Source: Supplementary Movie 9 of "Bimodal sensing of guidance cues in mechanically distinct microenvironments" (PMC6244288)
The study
The authors print narrow lines or grids of adhesion ligand on soft or stiff polyacrylamide gels, as a simplified version of aligned or crossed matrix fibres, and film how human breast carcinoma cells respond. They vary gel stiffness and use drugs against parts of the cytoskeleton and adhesion machinery.

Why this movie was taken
It is one of the Arp2/3 inhibition conditions on parallel (uniaxial) lines; Arp2/3 nucleates branched actin. An MDA-MB-468 cell is on a stiff gel (G' = 50 kPa) in 50 µM CK666, an Arp2/3 inhibitor. Other movies show the vehicle control (DMSO) on stiff lines and CK666 on soft lines (2.3 kPa). The cell is seen unlabelled in greyscale transmitted light. Red marks the type-I collagen lines, which run horizontally, 1 µm wide and 15 µm apart; this spacing can serve as a scale, as no scale bar is visible. Single panel; images every 2 min, with a printed clock in hours:minutes running from 00:00 to 01:58.

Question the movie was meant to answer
With Arp2/3 inhibited on a stiff substrate, what do the cell's ends and overall shape do relative to the collagen line over time?

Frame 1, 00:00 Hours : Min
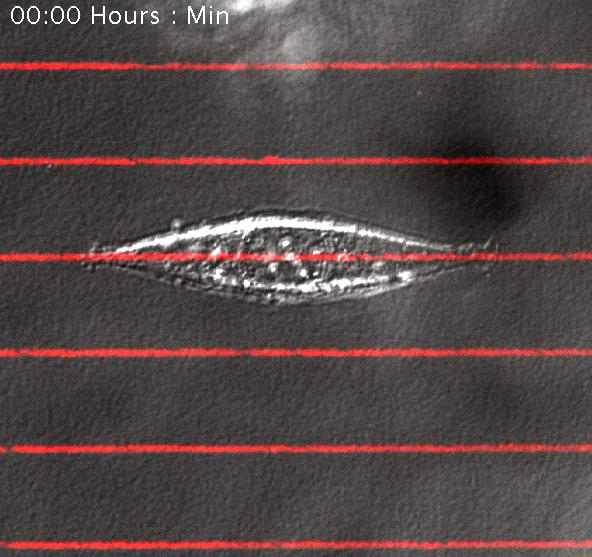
This breast carcinoma cell can grip the gel only where integrins bind collagen, so its adhesions are confined to a 1 µm strip while the rest of its underside lies over non-adhesive polyacrylamide. Normally, Arp2/3 builds branched actin that pushes out broad lamellipodia, formins and other nucleators build unbranched bundles and filopodia, and myosin II pulls against adhesions; on a stiff gel, those adhesions can bear high load and mature. CK666 holds Arp2/3 inactive, so the experiment asks what protrusion and shape remain when mainly linear actin and contractility are available.

At the start the cell is already fully polarised along one collagen line, a symmetric spindle about 65 µm long and 15 µm across at its middle, with both tapered ends on the line. Its smoothly bowed flanks suggest a cortex under tension, strung between two anchored ends, with the granular, vesicle-filled body, and probably the nucleus, bulging over gel it cannot hold. Each tip carries only a small, ruffled or finely spiky fringe reaching a few micrometres off the line, rather than a broad fan. That fits weak branched-actin protrusion, but one frame cannot show whether the tips are advancing, nor how long the drug has acted.

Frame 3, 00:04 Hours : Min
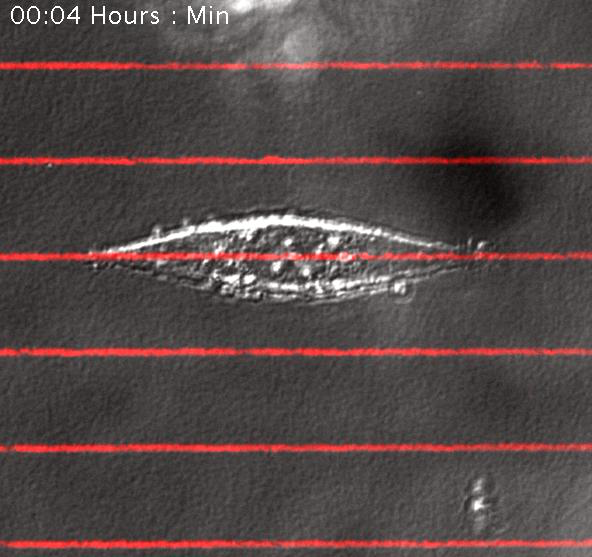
The cell keeps its grip on the collagen line while its unattached flanks begin to bleb more noticeably. By 00:02 several rounded bulges, about 2-3 µm across, have appeared on one long side, with smaller knobs on the other. By 00:04 most have gone or flattened, and a new one sits nearer one end. Appearing and vanishing within a frame or two fits blebs: myosin-driven pressure lifts membrane off the cortex, then a new actin cortex forms beneath and pulls it back. That cycle does not require Arp2/3, and in MCF10A breast epithelial cells Arp2/3 inhibition weakens cortex-membrane attachment and makes bleb-like protrusions more frequent [PMC4072770], though this movie alone cannot assign them to CK666. Small ruffles or early drug stress remain possible, but the intact spindle argues against cell collapse.

Both tips remodel their short spiky fringes. One draws its outermost spikes back by about 1 µm, while the other makes no clear net move. The end adhesions therefore probably still balance most of the cell's tension.

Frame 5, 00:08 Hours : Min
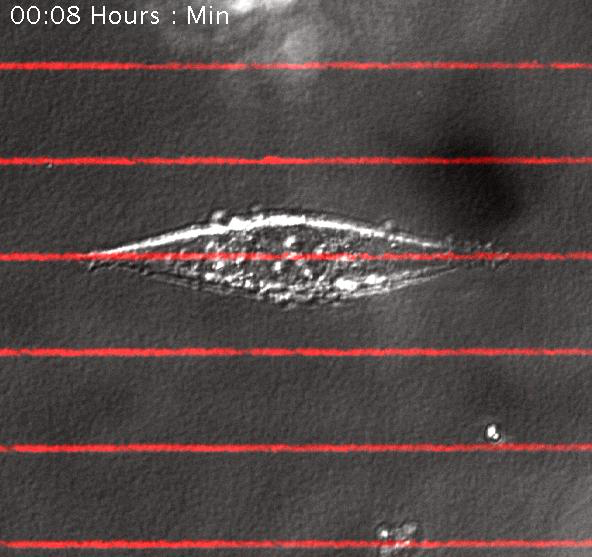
The cell holds a tensed, stationary spindle on its collagen line while blebbing moves from place to place along the free cortex. The bleb near one end at 00:04 is gone by 00:06, when others stand farther along the same flank. By 00:08 those have subsided too, and small knobs have risen on the opposite flank. Turnover within about 2 min supports the bleb reading over lasting protrusions. The switching of sites suggests that membrane-cortex attachment fails locally and is then repaired, rather than one side becoming a leading edge.

The two ends now differ because one has lost its fringe: by 00:06 its splayed spikes have been withdrawn, leaving a sharp tip on the collagen line, and it stays sharp at 00:08. Unanchored spikes were probably retracted while contacts on the collagen held. The other end's spiky fringe lies along several micrometres of the line, with too little change in reach to count as advance. These spikes could be filopodia built from linear actin or retraction fibres; their continual rearrangement slightly favours active filaments. Length and width stay near 64 and 14-15 µm, so contraction has not overcome the end adhesions, while vesicles keep shifting inside.

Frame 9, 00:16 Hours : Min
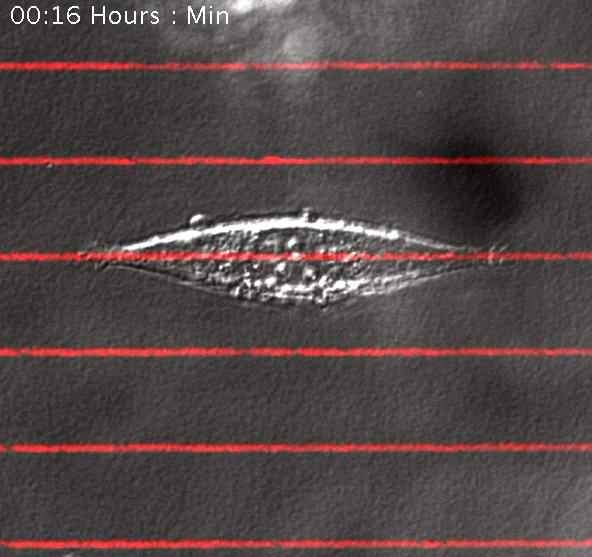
The two ends exchange character without moving the cell, so the asymmetry noted at 00:08 was not a lasting front-rear polarity. The formerly sharp end grows a spiky fringe from 00:10, spread over about 5 µm of the line by 00:14. Its outermost spikes reach only 1-2 µm past the old tip, and the smooth taper behind them has drawn back a few micrometres. At the opposite end the fringe shrinks after 00:12 to a small cluster, yet still reaches about as far out. Filopodia and retraction fibres may therefore coexist: linear actin probing the collagen while the body edge withdraws along attached strands.

The flanks keep blebbing, with sites changing in almost every frame, and the spindle's width holds. A few central spots hold their arrangement while surrounding granules shuffle; they are possibly nucleoli, which would place the nucleus mid-spindle. Tension remains roughly balanced, with neither end committing to advance.

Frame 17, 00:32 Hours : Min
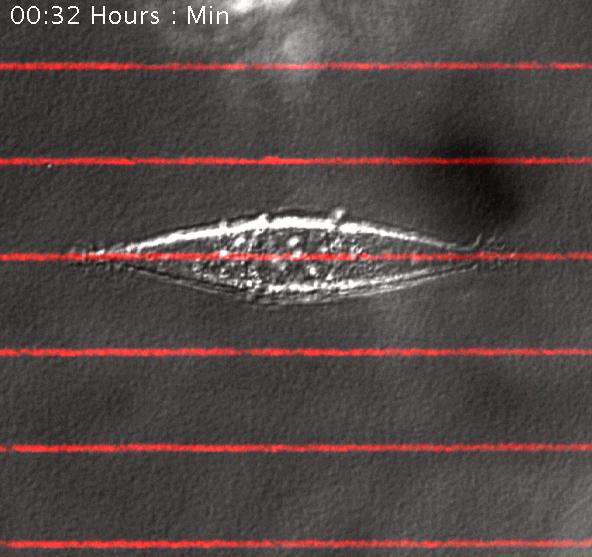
The cell keeps probing the collagen at both ends without converting that probing into migration. One fringe now reaches about 2 µm farther out and the other at most about 1 µm, for a tip-to-tip length of about 68-70 µm, but the reach varied by almost as much between frames, so this is at most slight spreading. The first of these ends had briefly sharpened again by 00:24, then carried spikes from 00:26. This reversal suggests active filopodial turnover, probably from linear actin, rather than retraction fibres alone. At the other end the body edge is blunter by 00:32, with fine spikes splaying 2-3 µm off the line. Those off-line spikes have no ligand to hold, and no broad lamellipodium fills in between them.

The flanks still bleb on both sides at changing sites, yet the width stays near 14-15 µm, so pressure is released locally without the cortex giving way. The central spots keep their arrangement and have moved less than 0.5 µm since 00:16, though about 1 µm since the start, which supports nucleoli in a nucleus that shifts only slowly.

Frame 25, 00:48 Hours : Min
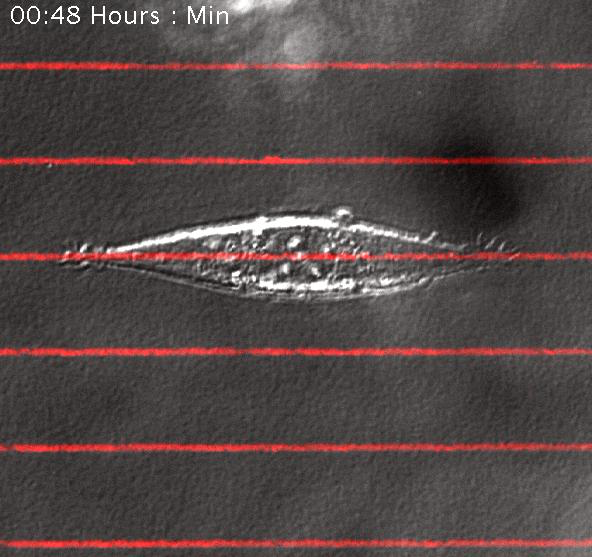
The cell is slowly lengthening along its collagen line in both directions, which strengthens the earlier hint of symmetric spreading. Between 00:42 and 00:48 one tip moves about 1-1.5 µm farther out and the other perhaps 0.5-1 µm, bringing the span to about 72 µm from roughly 65 µm at the start. At the first end the tapered body seems to follow the fringe, so some probing may now be consolidated by new integrin contacts on collagen; adhesions are not visible here, so that is a guess.

Both fringes end the interval as rows of separate, curved spikes, with those at the second end also rising along one flank. They still look like filopodia without a sheet between them, as expected if linear actin dominates under CK666.

The mid-body may be about 1 µm slimmer, near the measurement limit. Blebs keep changing sites, and the presumed nucleolar spots stay put, so the cell stretches around a stationary centre rather than migrating.

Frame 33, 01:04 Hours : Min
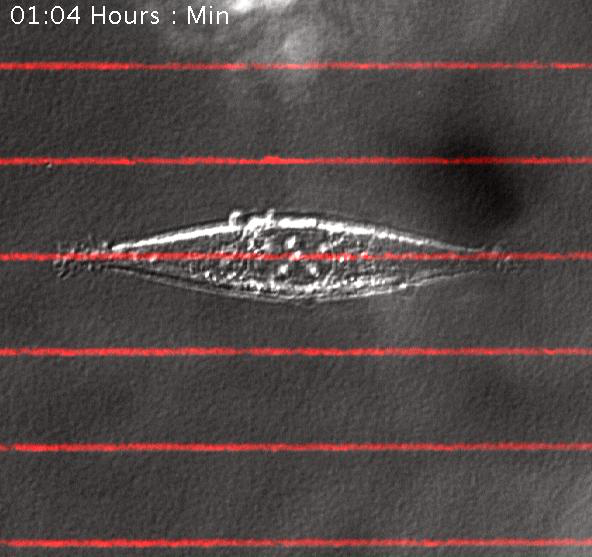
The cell drives one fringe to a new limit and then partly gives it up, so its lengthening has almost stalled by 01:04. That tip moves about 1 µm farther out by 00:50 and about 1.5 µm by 00:54, holds there until 01:00, then slips back by roughly half. At its peak the protrusion is a curved hook, and by 01:00 one or two small loops lie just off the collagen. Bending away from the ligand suggests poorly anchored actin bundles or a small fold of membrane between them, rather than a broad sheet. The tapered body follows by only 1-2 µm around 00:52-00:54 and is back by 01:04. The spikes probably extend and grip collagen without pulling the cell body forward for long, which weakens my guess that probing there was being consolidated.

At the opposite end, the spikes along the flank disappear and a smooth taper leads to a compact fringe reaching up to about 1 µm farther, leaving a span near 72-73 µm.

Blebbing has become episodic: the flanks are nearly smooth at 00:54 and 01:02, with knobs between, then a cluster beside mid-body at 01:04. Bright, short-lived bodies over the interior may be upper-surface blebs or vesicles. Width is unchanged, and the central spots keep their arrangement inside a granule-poor zone, supporting nucleoli; they shift back by about 0.5 µm, so the nucleus is not advancing.

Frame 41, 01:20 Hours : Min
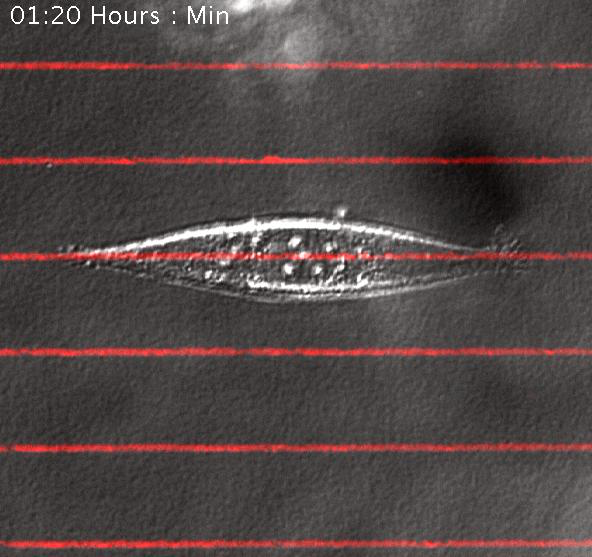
The cell lets its tapered body fill back in behind existing spikes at one end, more fully than it did around 00:54. The smooth taper there reaches about 4 µm farther out than at 01:04, while the splayed spikes pull back by about 1.5 µm around 01:08-01:14 and end about 1 µm short of where they were. The taper fills in by 01:10, partly withdraws by 01:14, and fills again by 01:18. Contacts along the collagen may hold this reach while cytoplasm and cortex move in and out; in spreading Arp3-depleted fibroblasts, filopodia act as tracks along which cytoplasm advances [PMC7882613].

The opposite end goes the other way, with a fringe that becomes broader and rises about 4-5 µm off the line by 01:20. Its reach gains only about 1 µm, mostly by 01:06, and the gaps between spikes still do not fill into a sheet. The span stays near 72-73 µm and the width near 14-15 µm.

Blebbing is now clearly sparser than in the first 40 min. The mid-body cluster is gone by 01:06, and only one or two blebs stand at a time from 01:08, including one beside the refilling tip at 01:12, with several frames almost smooth. Cortical pressure may have eased or membrane attachment strengthened. The presumed nucleolar spots shift together by perhaps 0.5-1 µm toward the broader fringe, too little to call migration.

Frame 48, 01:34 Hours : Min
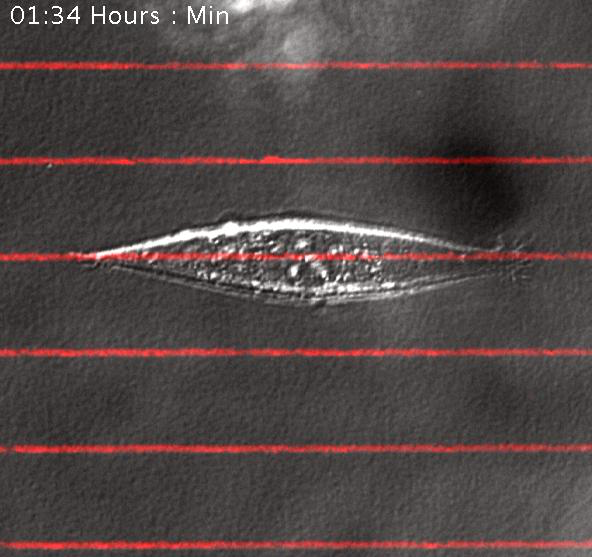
The cell loses ground at one end while holding the other, its clearest front-rear bias so far. The end whose taper had refilled by 01:20 still carries spikes at 01:24, then they shrink. By 01:34 its splayed spikes have withdrawn about 4 µm and the thin process on the collagen about 2 µm, leaving a sharp tip not far from where this end began the movie. The smooth taper withdraws by 1-2 µm too, so the contacts I thought might hold that reach did not last; contractile pull probably exceeded their grip. The loss is gradual, over about 10 min, rather than a sudden detachment.

The opposite fringe reaches less than 1 µm farther but ends as curved, separate spikes splayed to both sides of the line, still without a sheet. The span shortens to about 70-72 µm, with width unchanged. The presumed nucleolar spots drift another 1 µm or so toward that fringe, suggesting a small shift of the cell body rather than established migration. A diagonal streak joins two spots from 01:28, possibly from nuclear deformation, rotation or a focus change. A few blebs still appear at changing flank sites.

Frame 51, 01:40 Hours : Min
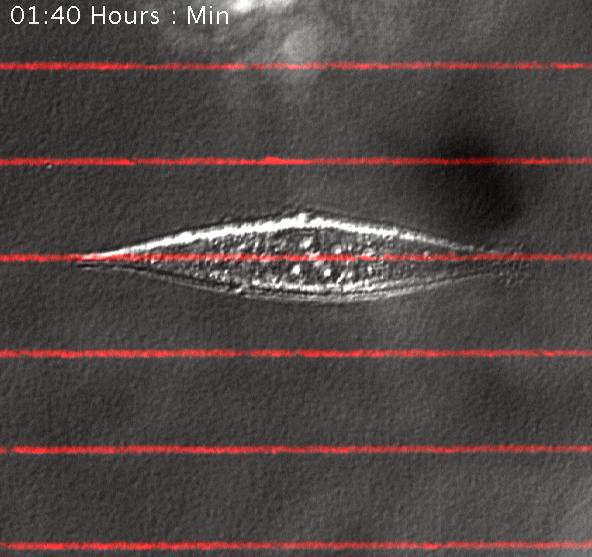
The cell recovers at the end it had been losing, yet its nucleus keeps moving toward the other end, so the front-rear bias noted at 01:34 persists only weakly. At the recovering end, body and cortex refill the tip along the collagen: the smooth taper reaches about 2-3 µm farther out by 01:40, mostly by 01:38, while the outermost point barely moves. Some attachment therefore probably survived the pullback, and my suggestion that contraction had exceeded its grip was too strong. The opposite fringe becomes fainter and more compact, drawing in by perhaps 1 µm, again without forming a sheet. The span stays near 70-72 µm, and the width is unchanged. The presumed nucleolar spots move together by another 0.5-0.8 µm in these 6 min, at least as fast as before, which a contractile imbalance or rearranged cytoplasm could produce without either end stepping forward.

Blebbing is slight: a knob on one side is gone by 01:36, small bulges rise on the other by 01:38, and a new knob at mid-body gives the first flank a slight peak at 01:40. The diagonal streak breaks up by 01:38, leaving the spots in roughly their former arrangement. That favours a focus change or an overlying structure over lasting nuclear deformation.

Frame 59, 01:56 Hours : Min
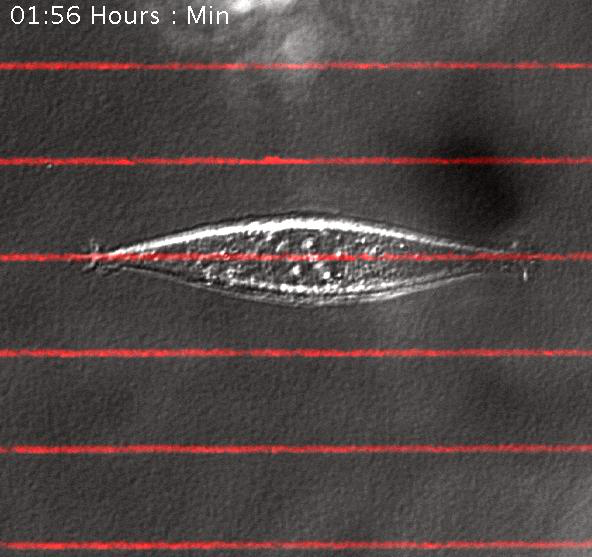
The cell again trades a filled tip for spikes, so the refilling seen at 01:40 was another reversible excursion. At that end, the smooth taper draws back about 4-5 µm while the outermost point retreats by less than 1 µm. Fine spikes show from 01:46, and by 01:56 they splay 2-3 µm to both sides of the collagen. Contractile cortex probably pulls cytoplasm inward while a few distal contacts hold; retraction fibres and linear-actin filopodia could both contribute. The opposite fringe regrows, reaching about 1 µm farther as separate spikes, without a sheet. Span and width stay near 71 and 15 µm, so neither end dominates.

Blebs on both flanks at 01:46 vanish by 01:48; a cluster on one flank at 01:50 is gone by 01:54, leaving both flanks nearly smooth. The diagonal streak is back by 01:48 in the same place among the presumed nucleoli, so my 01:40 reading was too dismissive: it may be a persistent nuclear fold moving through focus.

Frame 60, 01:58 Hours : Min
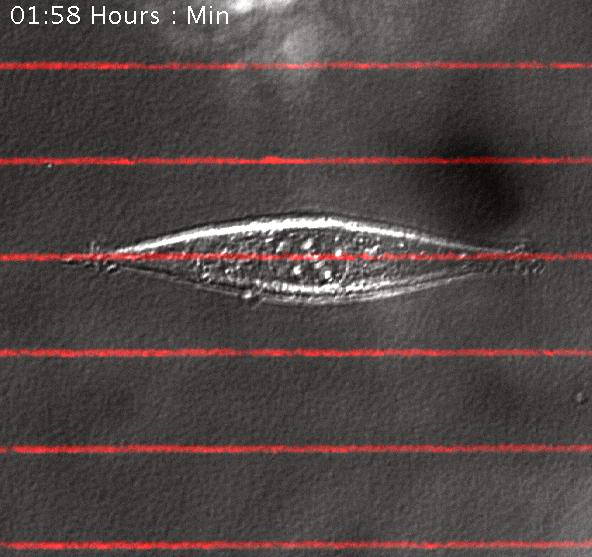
The cell ends the movie still probing the collagen from a stable, two-ended spindle. In the last 2 min, one tip sends a thin process about 2-3 µm farther along the line while the smooth taper behind it stays put. That process lies beyond the previous visible tip, so it favours active extension, probably a filopodium of linear actin, over a retraction fibre left by withdrawal, although a faint strand could have been there unseen. The opposite fringe also reaches about 2 µm farther, its most advanced position in the movie, and becomes denser and less splayed, still without a broad sheet. These two extensions raise the span from about 70 to 74-75 µm, but one frame cannot show whether this will last.

A new bleb about 2 µm across breaks one nearly smooth flank, while width stays near 14-15 µm. A curved boundary now shows beside the central spots, supporting a nucleus there. Under CK666, this cell keeps reversible tip dynamics and alignment without sustained migration; the drug's specific contribution needs the DMSO comparison.

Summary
This breast carcinoma cell adheres along one collagen line as a tensed spindle, its cortex probably strung between end adhesions while the body bulges over gel it cannot grip. With Arp2/3 inhibited, both ends probe mainly with separate spikes, probably filopodia plus some retraction fibres, sometimes curling into hooks or small loops (00:54-01:00). Span grows from about 65 µm at 00:00 to 72-73 µm around 01:04, falls to about 70-72 µm from 01:34 to 01:56, then reaches 74-75 µm in the last frame; width stays near 14-15 µm. The ends are not equivalent. One makes a 5 µm excursion by 00:54-01:00, loses most of it by 01:34, and stands only about 2 µm beyond its start at 01:58. The opposite end ratchets outward by about 5 µm by 01:56 and 7 µm by 01:58, its taper following. The presumed nucleus drifts about 3.6 µm the same way, more than half of it between 01:04 and 01:40. This is slow, biased elongation rather than established migration. Short-lived blebs crowd the free flanks for the first 40 min and then become about three to four times rarer, while the spindle holds.

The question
The movie answers the descriptive question clearly for one cell. With Arp2/3 inhibited on the stiff gel, the cell stays a spindle aligned with its collagen line, keeps its width, and lengthens by about 5 µm by 01:56, or 9 µm counting the final frame. Its ends stay on the line, with short spikes splaying a few micrometres off it and no broad, lasting lamellipodium. One end fluctuates reversibly (01:00, 01:34, 01:58), while the other gains ground slowly. The study's other movies give some contrast. The CK666 cell on soft lines stays short and abruptly loses length (00:29-00:31, 00:52-00:54), so stiffness probably lets end adhesions hold without branched actin. Two vehicle cells on stiff lines also become spindles, with curled, looping tip fringes; one later shortens and rounds up and the other slides several micrometres. Alignment and spindle shape therefore do not need the drug. The movie only partly answers what Arp2/3 does: these are one or two cells per condition, with no pre-drug period and no visible actin, and residual Arp2/3 activity cannot be excluded.

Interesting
First, the smooth taper at the reversible end moves several micrometres while the outermost spikes move less (01:04-01:20, 01:40-01:56). Distal contacts might hold a track that contractile cytoplasm leaves and refills; in spreading Arp3-depleted fibroblasts, filopodia serve as such tracks [PMC7882613]. I am confident of the motion, only moderately of the cause; imaging paxillin and F-actin, then adding blebbistatin, would test it.

Second, one end slowly gains ground, with the presumed nucleus following. Linear actin and adhesion might suffice for weak polarity, or this could be a chance drift. Confidence is moderate for the bias and low for its meaning. Longer tracking of many cells, with formin inhibition and a nuclear label, would distinguish these.

Third, flank blebs change site within about 2 min and grow rarer over time. Weak cortex-membrane attachment under myosin pressure could explain them; in MCF10A cells Arp2/3 inhibition weakens that attachment and increases bleb-like protrusions [PMC4072770]. The vehicle cells on stiff lines show no obvious flank blebs once spread, but they were filmed with different optics, and a CK666 cell on a stiff grid also has smooth free edges in the frames checked. CK666 alone is therefore probably not sufficient, and blebbing may subside as the cell settles. I am fairly sure they are blebs and that they decline, unsure of the drug's role. Compare bleb rates over time in DMSO, the inactive analogue CK689 and CK666 plus blebbistatin, with labelled ezrin and myosin.

